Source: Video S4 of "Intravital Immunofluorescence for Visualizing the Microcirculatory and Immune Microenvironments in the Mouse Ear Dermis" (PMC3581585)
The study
The authors develop a way to film the living dermis of the dorsal ear in anaesthetised mice (BALB/c, 8-12 weeks, unless otherwise noted). The ventral skin and cartilage are surgically pulled away, and the exposed dermis is imaged with a fluorescence stereomicroscope. They use it to follow immune cells, extracellular matrix, and blood and lymphatic vessel function.

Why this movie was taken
It is part of checking the state of the blood and lymphatic circulation after the surgery. Fluorescent dextran (155 kDa) was infused intravenously, and the dermis was filmed immediately after surgery. The single channel, shown in red, is taken to be the dextran; the caption calls it FITC-dextran, while the paper uses red TRITC-dextran elsewhere, so the dye is uncertain. White arrows, present in the first frame, mark lymphatic capillaries according to the caption. One panel, 65 frames, about 7 s apart on average by the printed clock (14:31:52 to 14:39:11); the caption gives 9 min. Scale bar 50 µm.

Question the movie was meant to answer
How is the infused dextran distributed among blood vessels, surrounding tissue and lymphatic capillaries, and does this change over time?

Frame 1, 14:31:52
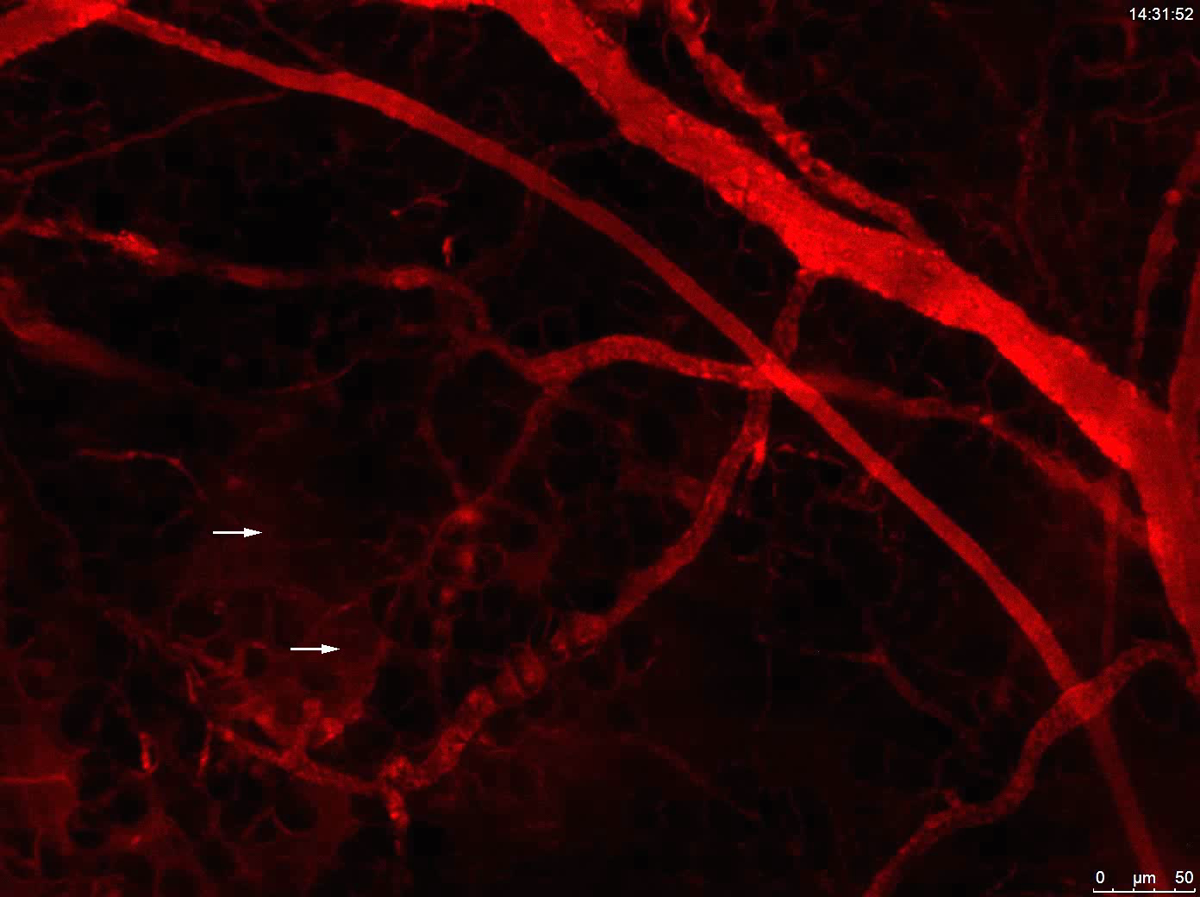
The dermal circulation carries blood in through arterioles, exchanges fluid across capillaries, and drains through venules, while blind-ended lymphatic capillaries collect what leaks into the matrix. Dextran of 155 kDa marks plasma: continuous endothelium normally retains most of it, and what escapes, mainly across postcapillary venules when they are inflamed, is too large to return easily to blood and should leave through lymphatics, whose loose, flap-like junctions admit macromolecules (PMC7274196). The experiment asks whether this partition survives surgery.

At this moment most tracer is still inside blood vessels. The broad vessel, roughly 30 µm wide and strongest in signal, is probably a collecting venule; the slim, smooth, unbranching one running beside it, about 10 µm wide, is probably an arteriole. Smaller, mottled vessels join them, the mottling probably reflecting blood cells that exclude dextran. These identities rest on shape alone, and a still frame cannot show flow.

Some dextran already seems to lie outside vessels: a diffuse haze surrounds small vessels near the lower arrow, outlining dark, rounded cells, probably adipocytes, that exclude it. Out-of-focus plasma could contribute. The arrowed lymphatic capillaries hold little dextran, barely distinguishable from this haze, so this frame alone cannot establish uptake.

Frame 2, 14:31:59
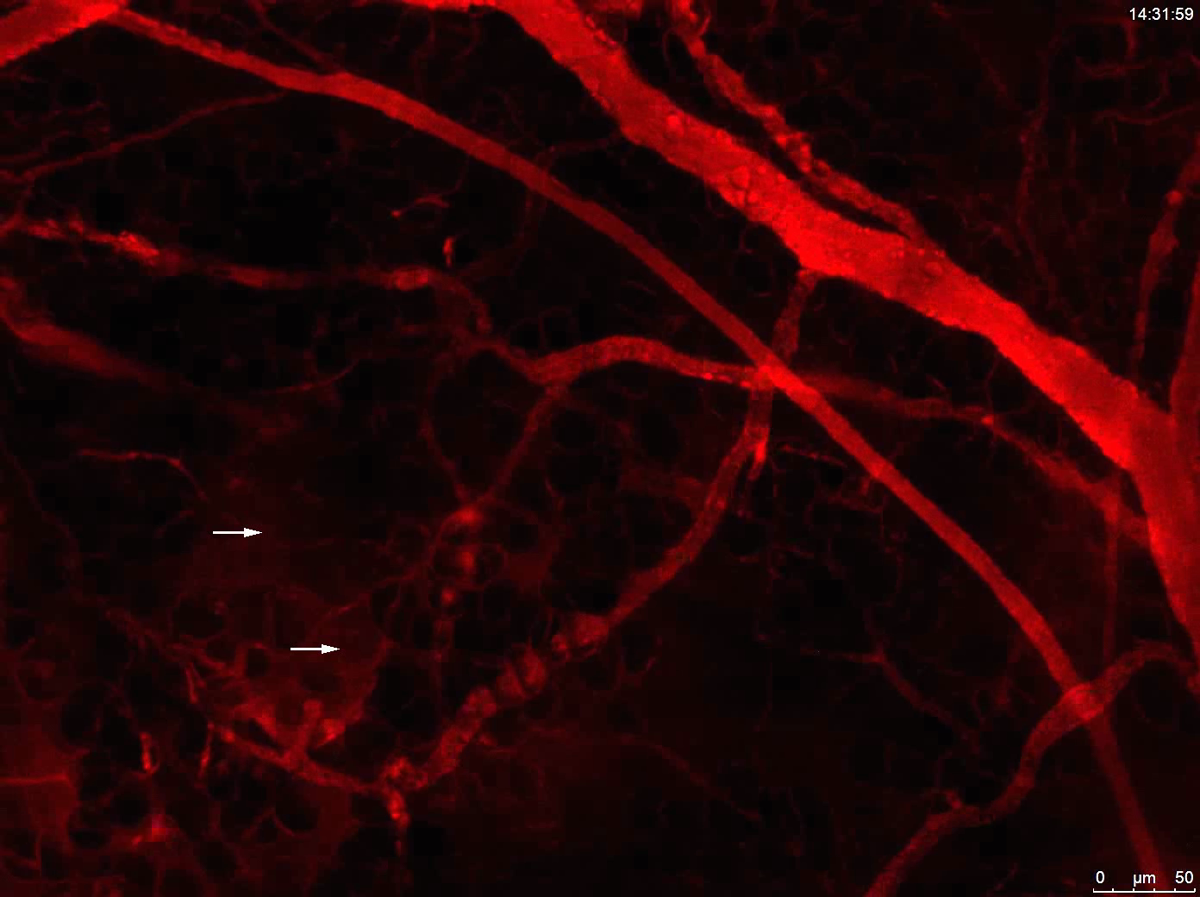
The blood and tissue compartments hold their dextran unchanged over these seven seconds, and the haze around the adipocyte-like cells is no stronger. The blurred, tapering vessel above the upper arrow behaves differently: it gains roughly a tenth in signal, and a faint patch begins to show just beyond its tapering end. Tracer may be advancing there, although a small depth shift cannot be excluded from one interval. The arrowed lymphatic capillaries themselves stay as faint as before.

Inside the vessels, the fine mottling of the small branches differs slightly between frames, as expected if blood cells move through labelled plasma. Blood normally travels much farther than this field in seven seconds, so cells cannot be matched and neither speed nor direction can be read.

Along the broad, probable venule, a few rounded, cell-sized profiles keep nearly the same positions in both frames. Free-flowing cells would have been swept away, so these are probably leukocytes attached to the endothelium, as surgery can provoke in venules, or cells of the wall itself; without a cell marker, the two cannot be separated.

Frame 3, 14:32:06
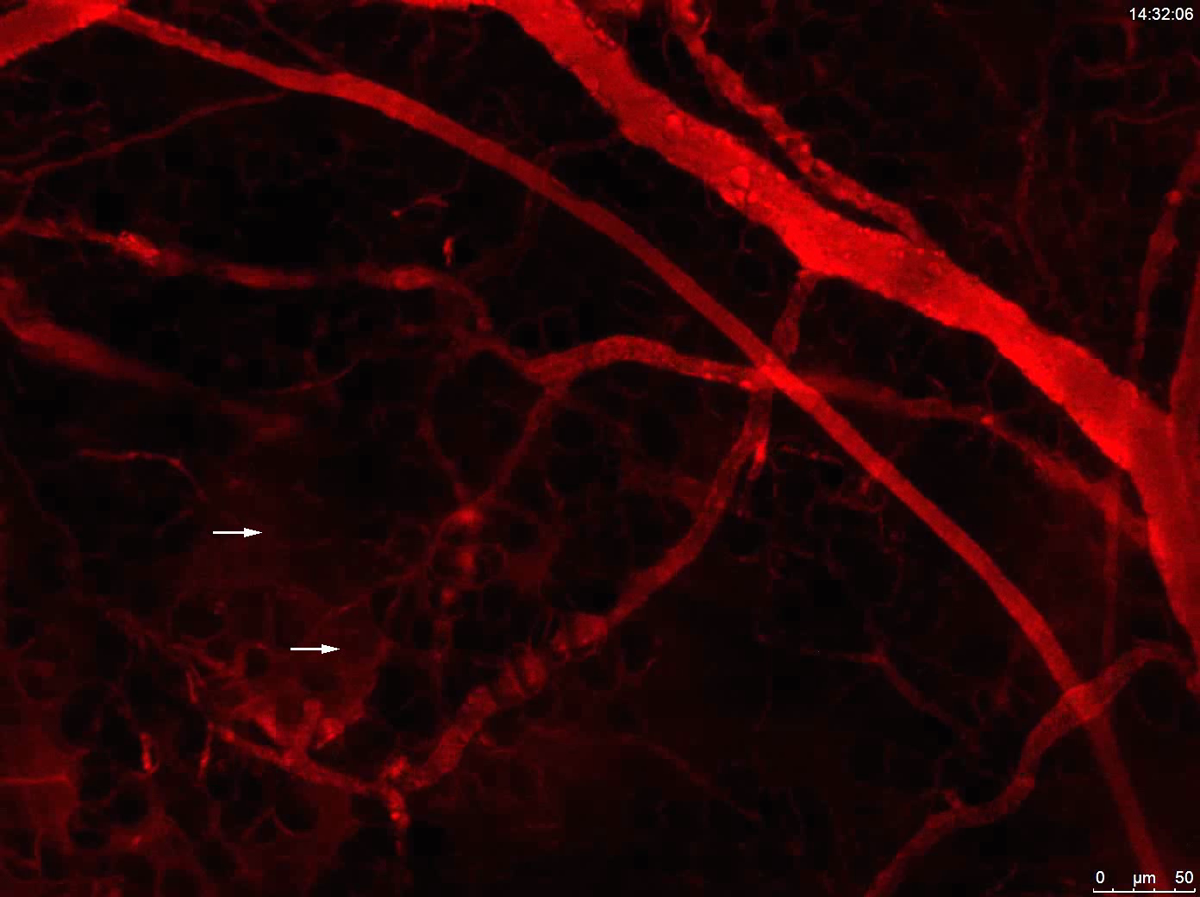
The tapering vessel above the upper arrow gains dextran for a second interval, and the patch just beyond its end is now plain where it was only hinted at before. Blood vessels and the adipocyte-bordering haze hold steady, so this is a local change. Two rises in succession along one line favour tracer advancing inside a vessel, perhaps a lymphatic leading toward the arrows, over plasma exposed by passing blood cells. A slow local leak or slight depth shift remains possible. Beside the upper arrow itself there is still no measurable gain.

In the broad, probable venule, several small rounded profiles along the wall hold their places again, strengthening the case for attached leukocytes or wall cells. A nearby side branch keeps changing its mottling, with rounded outlines appearing at different places from frame to frame, as expected of blood cells passing through labelled plasma.

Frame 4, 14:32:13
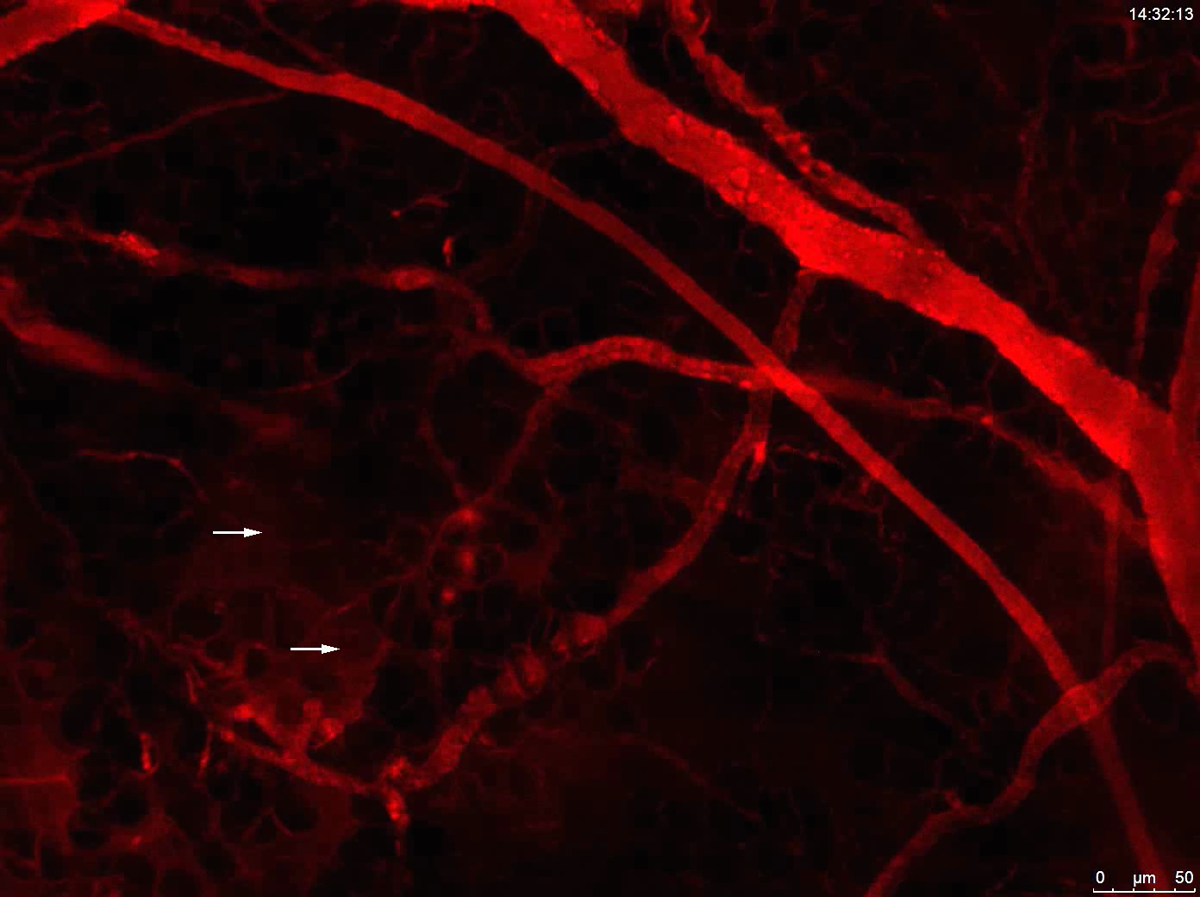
The tapering vessel is passing dextran farther: the patch beyond its end brightens again and its edge starts to turn around a bend toward the upper arrow. The haze around the adipocyte-like cells and the blood vessels show no matching gain, so a general rise or a focus change explains this poorly. The signal lengthens along one course and does not spread evenly, which favours filling of a lumen, probably lymphatic, over a leak. The segment beside the upper arrow is not yet labelled above the haze.

The small vessel to the right of the arrows carries separate beads that have held their places since the start; the lowest is now brighter. Plasma gaps between flowing blood cells should not stay put, so these may be stalled plasma or stationary cells. In the side branch joining the broad venule, the mottling has rearranged again and a rounded, darker outline sits near its mouth, consistent with a blood cell in transit or briefly lodged. The larger rounded profiles in the venule remain in place, still consistent with adherent leukocytes or wall cells.

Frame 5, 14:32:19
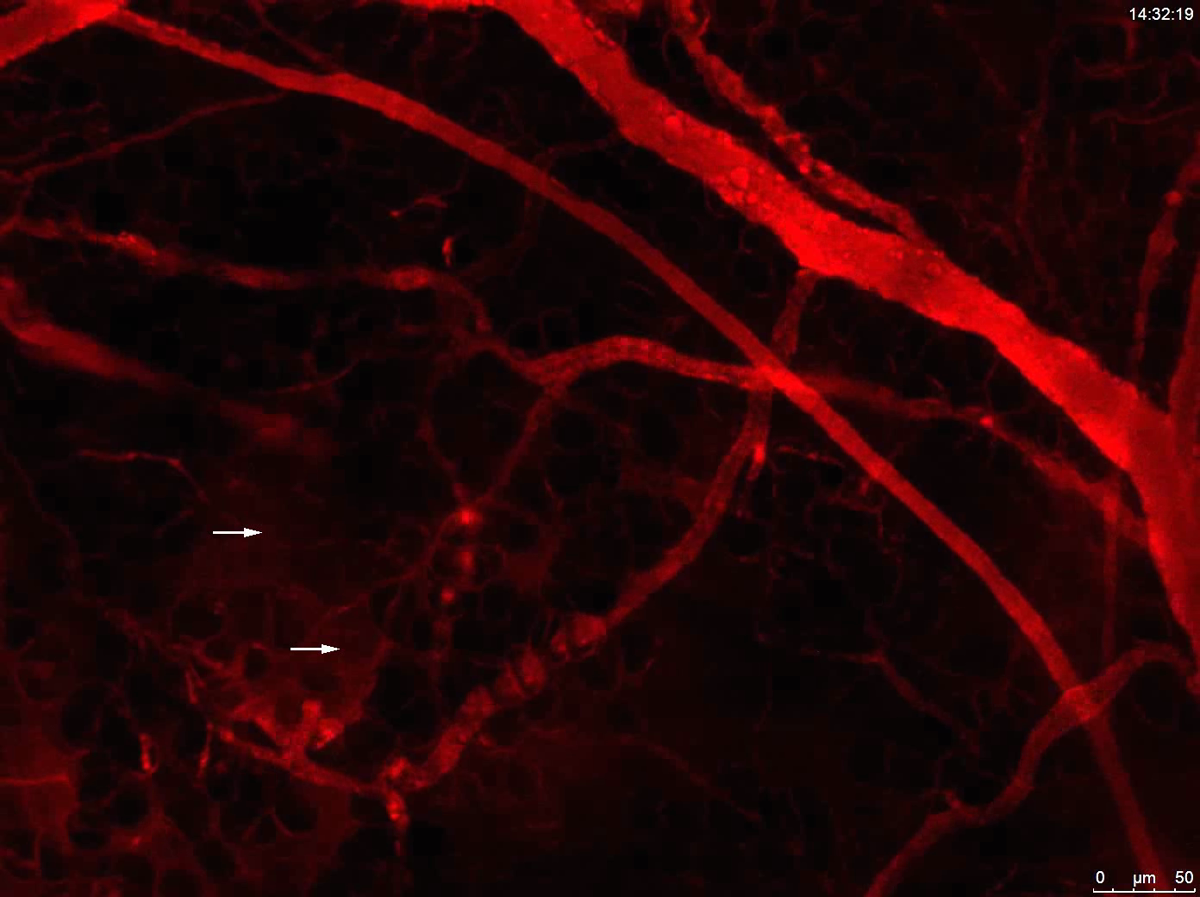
The probable lymphatic keeps filling: the patch beyond the tapering vessel is brighter again and extends farther around the bend, while the segment beside the upper arrow has barely changed. Since the start the tapering vessel has gained about a third in signal and the patch has nearly doubled, yet the adipocyte-bordering haze is flat. A step-by-step advance along one course, without a halo, argues for tracer moving inside a lumen and against a spreading leak.

In the small vessel right of the arrows, the bright beads keep their places, the uppermost only becoming more compact. They are probably stalled plasma, loops of vessel crossing the focal plane, or wall-associated cells holding dextran. By contrast, the branch reaching the crossing with the probable arteriole loses its brightest flecks, consistent with blood cells passing through it.

In the broad venule, the main rounded profiles stay fixed. Several look as bright as the surrounding plasma, or brighter, whereas a leukocyte that excludes dextran should look dark. Wall cells or dextran uptake therefore deserve equal weight.

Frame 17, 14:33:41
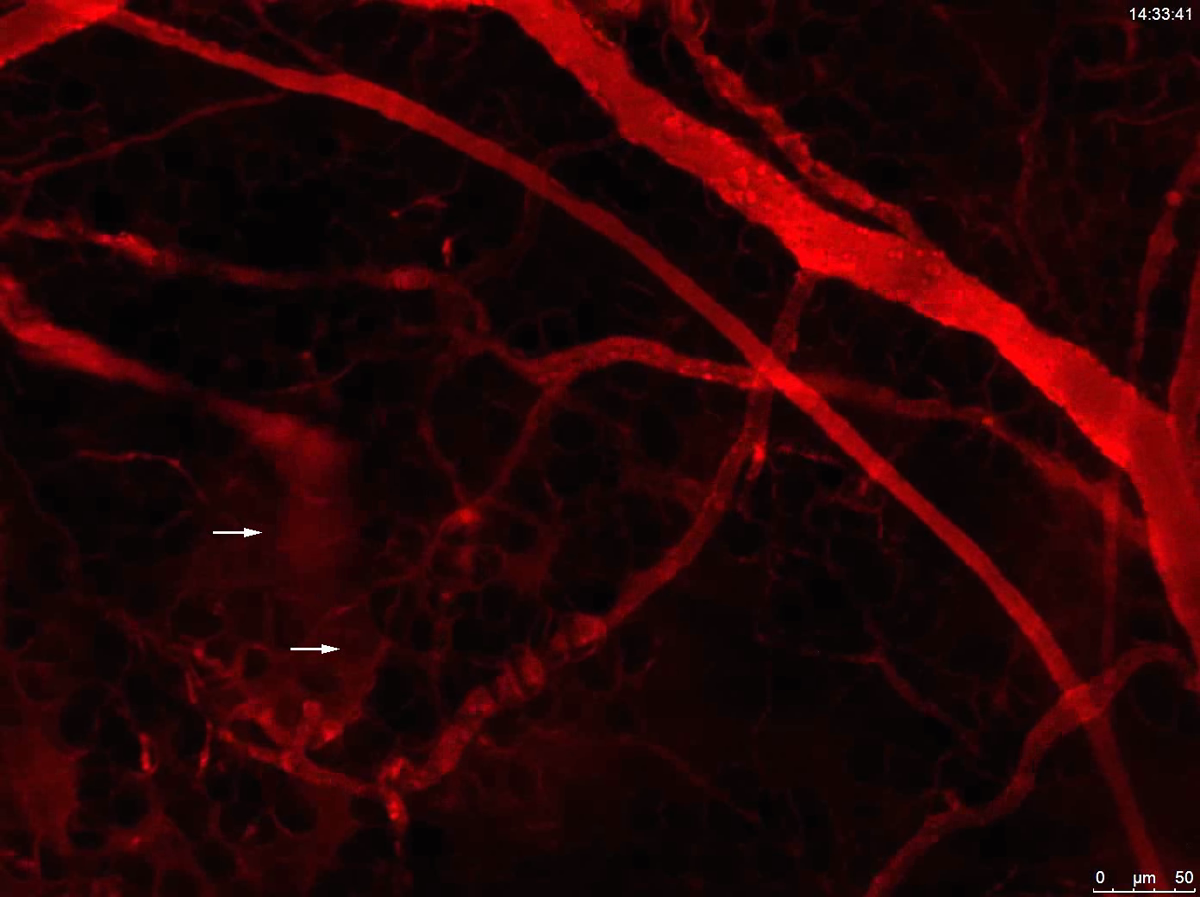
The lymphatic capillary at the upper arrow has now begun to carry dextran. The tracer continues from the blurred, tapering vessel, itself nearly half brighter than at the last note, around the bend into a broad, blunt column that passes the arrow and fades before the lower one. The column became measurable beside the upper arrow at about 14:32:33 and its lower end at about 14:33:20, so the front moved at roughly 2 µm per second down to the arrow and more slowly beyond it. The part above the arrow was mostly filled by 14:33:14; the part beside and below the arrow is still gaining.

The signal keeps a tubular outline instead of spreading radially, and the adipocyte-bordering haze does not strengthen, so a local leak is unlikely. Neighbouring capillaries stay about equally sharp, arguing against a depth shift. Probably dextran leaked from blood vessels elsewhere, entered the lymphatic there and moved along its lumen, though flow direction is inferred from the advancing signal.

The early patch beyond the tapering vessel was thus the front of this filling, and the tapering vessel is probably part of the same lymphatic. The blood vessels still hold most of the tracer.

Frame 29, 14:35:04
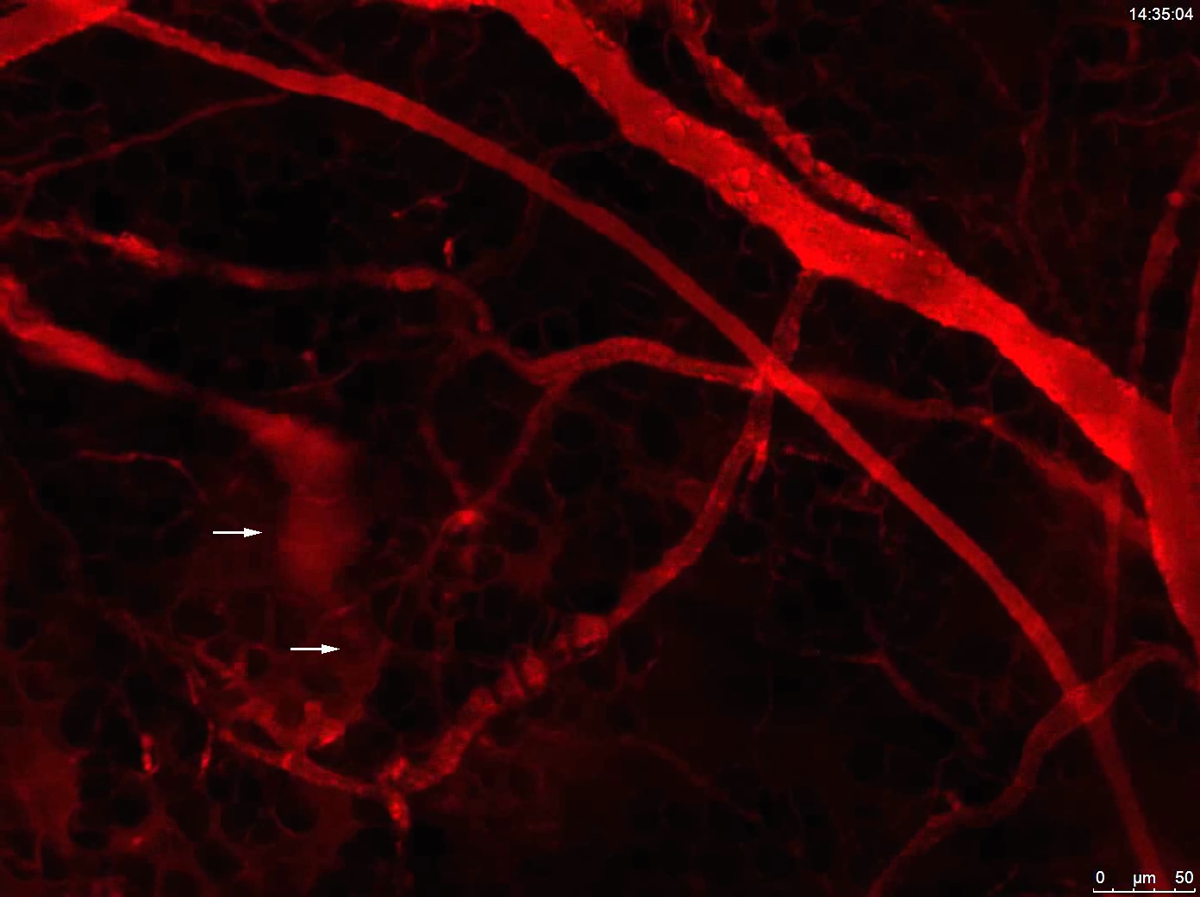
The lymphatic capillary keeps accumulating dextran. Its column beside the upper arrow is about half brighter and more sharply bounded, most of this gain being present by about 14:34:37. The advance has slowed rather than stopped: beyond the column's lower end, a faint, much narrower extension has begun to label toward the lower arrow, at well under 1 µm per second. Labelled lymph is probably still arriving through the tapering vessel, now near its brightest, and mixing with unlabelled lymph. The change to a slim outlet, a valve or simply slow flow could explain the slow front. A waist divides the column, about 25 µm across against roughly 33 µm on either side, but a fine blood capillary crosses there, so I would not call it a valve.

On one side of the waist, facing the beaded vessel, a very faint diffuse signal is appearing within a few tens of micrometres; the opposite side shows none. A deeper lymphatic side branch or a slight leak could produce it. Haze elsewhere does not strengthen. The blood vessels remain strongly labelled. In the small branch curving below the lymphatic, bright bulges separated by dark bars persist, suggesting stationary cells or wall structure rather than passing blood cells.

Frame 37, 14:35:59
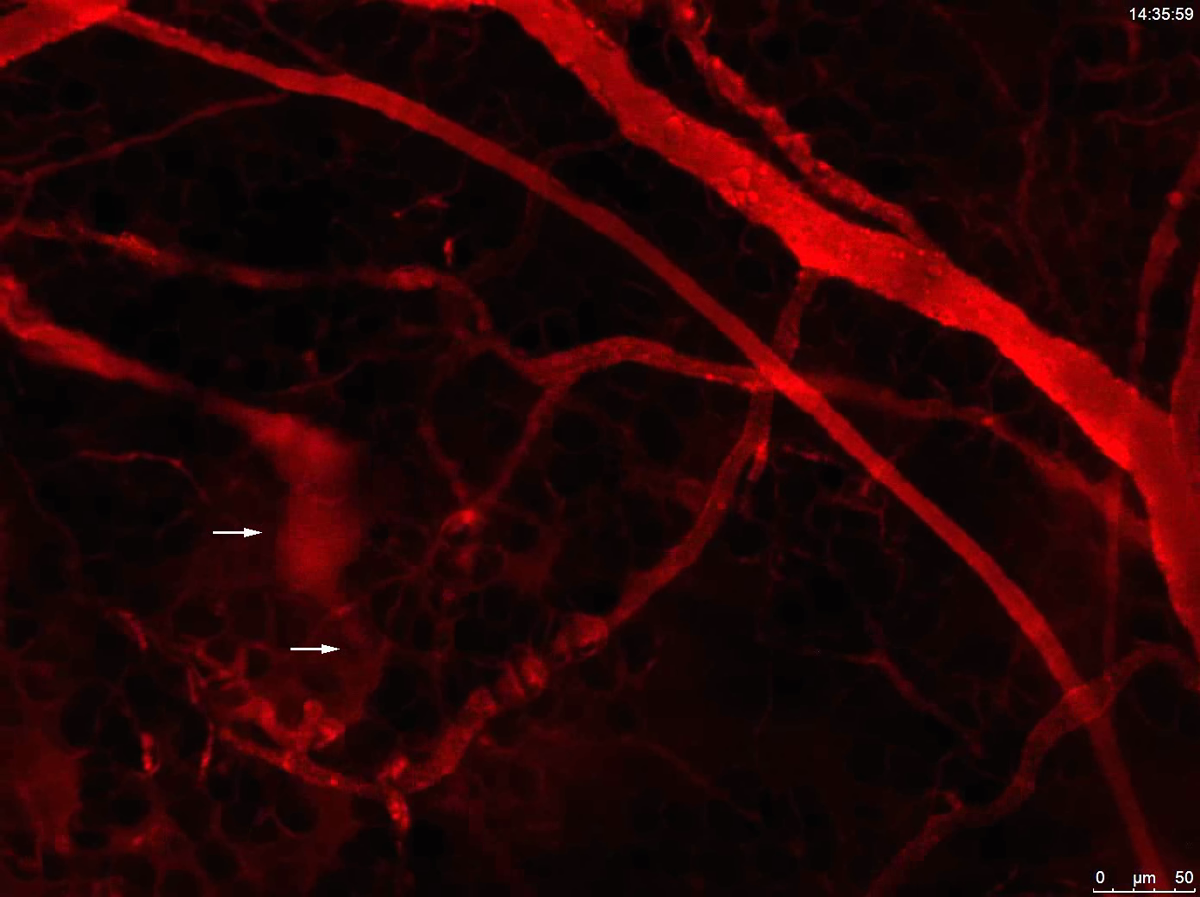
The lymphatic capillary continues to gain dextran slowly. The column beside the upper arrow is about a fifth brighter, and the waist persists at the same width and place, so mixing has not erased it. The narrow extension beyond the fine crossing capillary is slightly stronger, though still close to the haze at the lower arrow. The tapering vessel feeding the column has stopped gaining and is a little dimmer, so supply may be levelling off while tracer already inside moves on.

Two fainter changes have begun or grown. Beyond the curving blood branch, in line with the narrow extension, a blurred band has appeared since about 14:35:10; it is probably a deeper continuation of the lymphatic. The one-sided haze beside the waist reaches farther toward the beaded vessel, as a deeper side branch or a small leak would.

A short capillary segment to the left of the lower arrow has lit up, either because plasma entered it or through a small local depth change. The large rounded profiles in the broad venule hold their places, so their cells or wall structures have not detached. Haze around the adipocyte-like cells is unchanged, and the blood vessels remain strongly labelled.

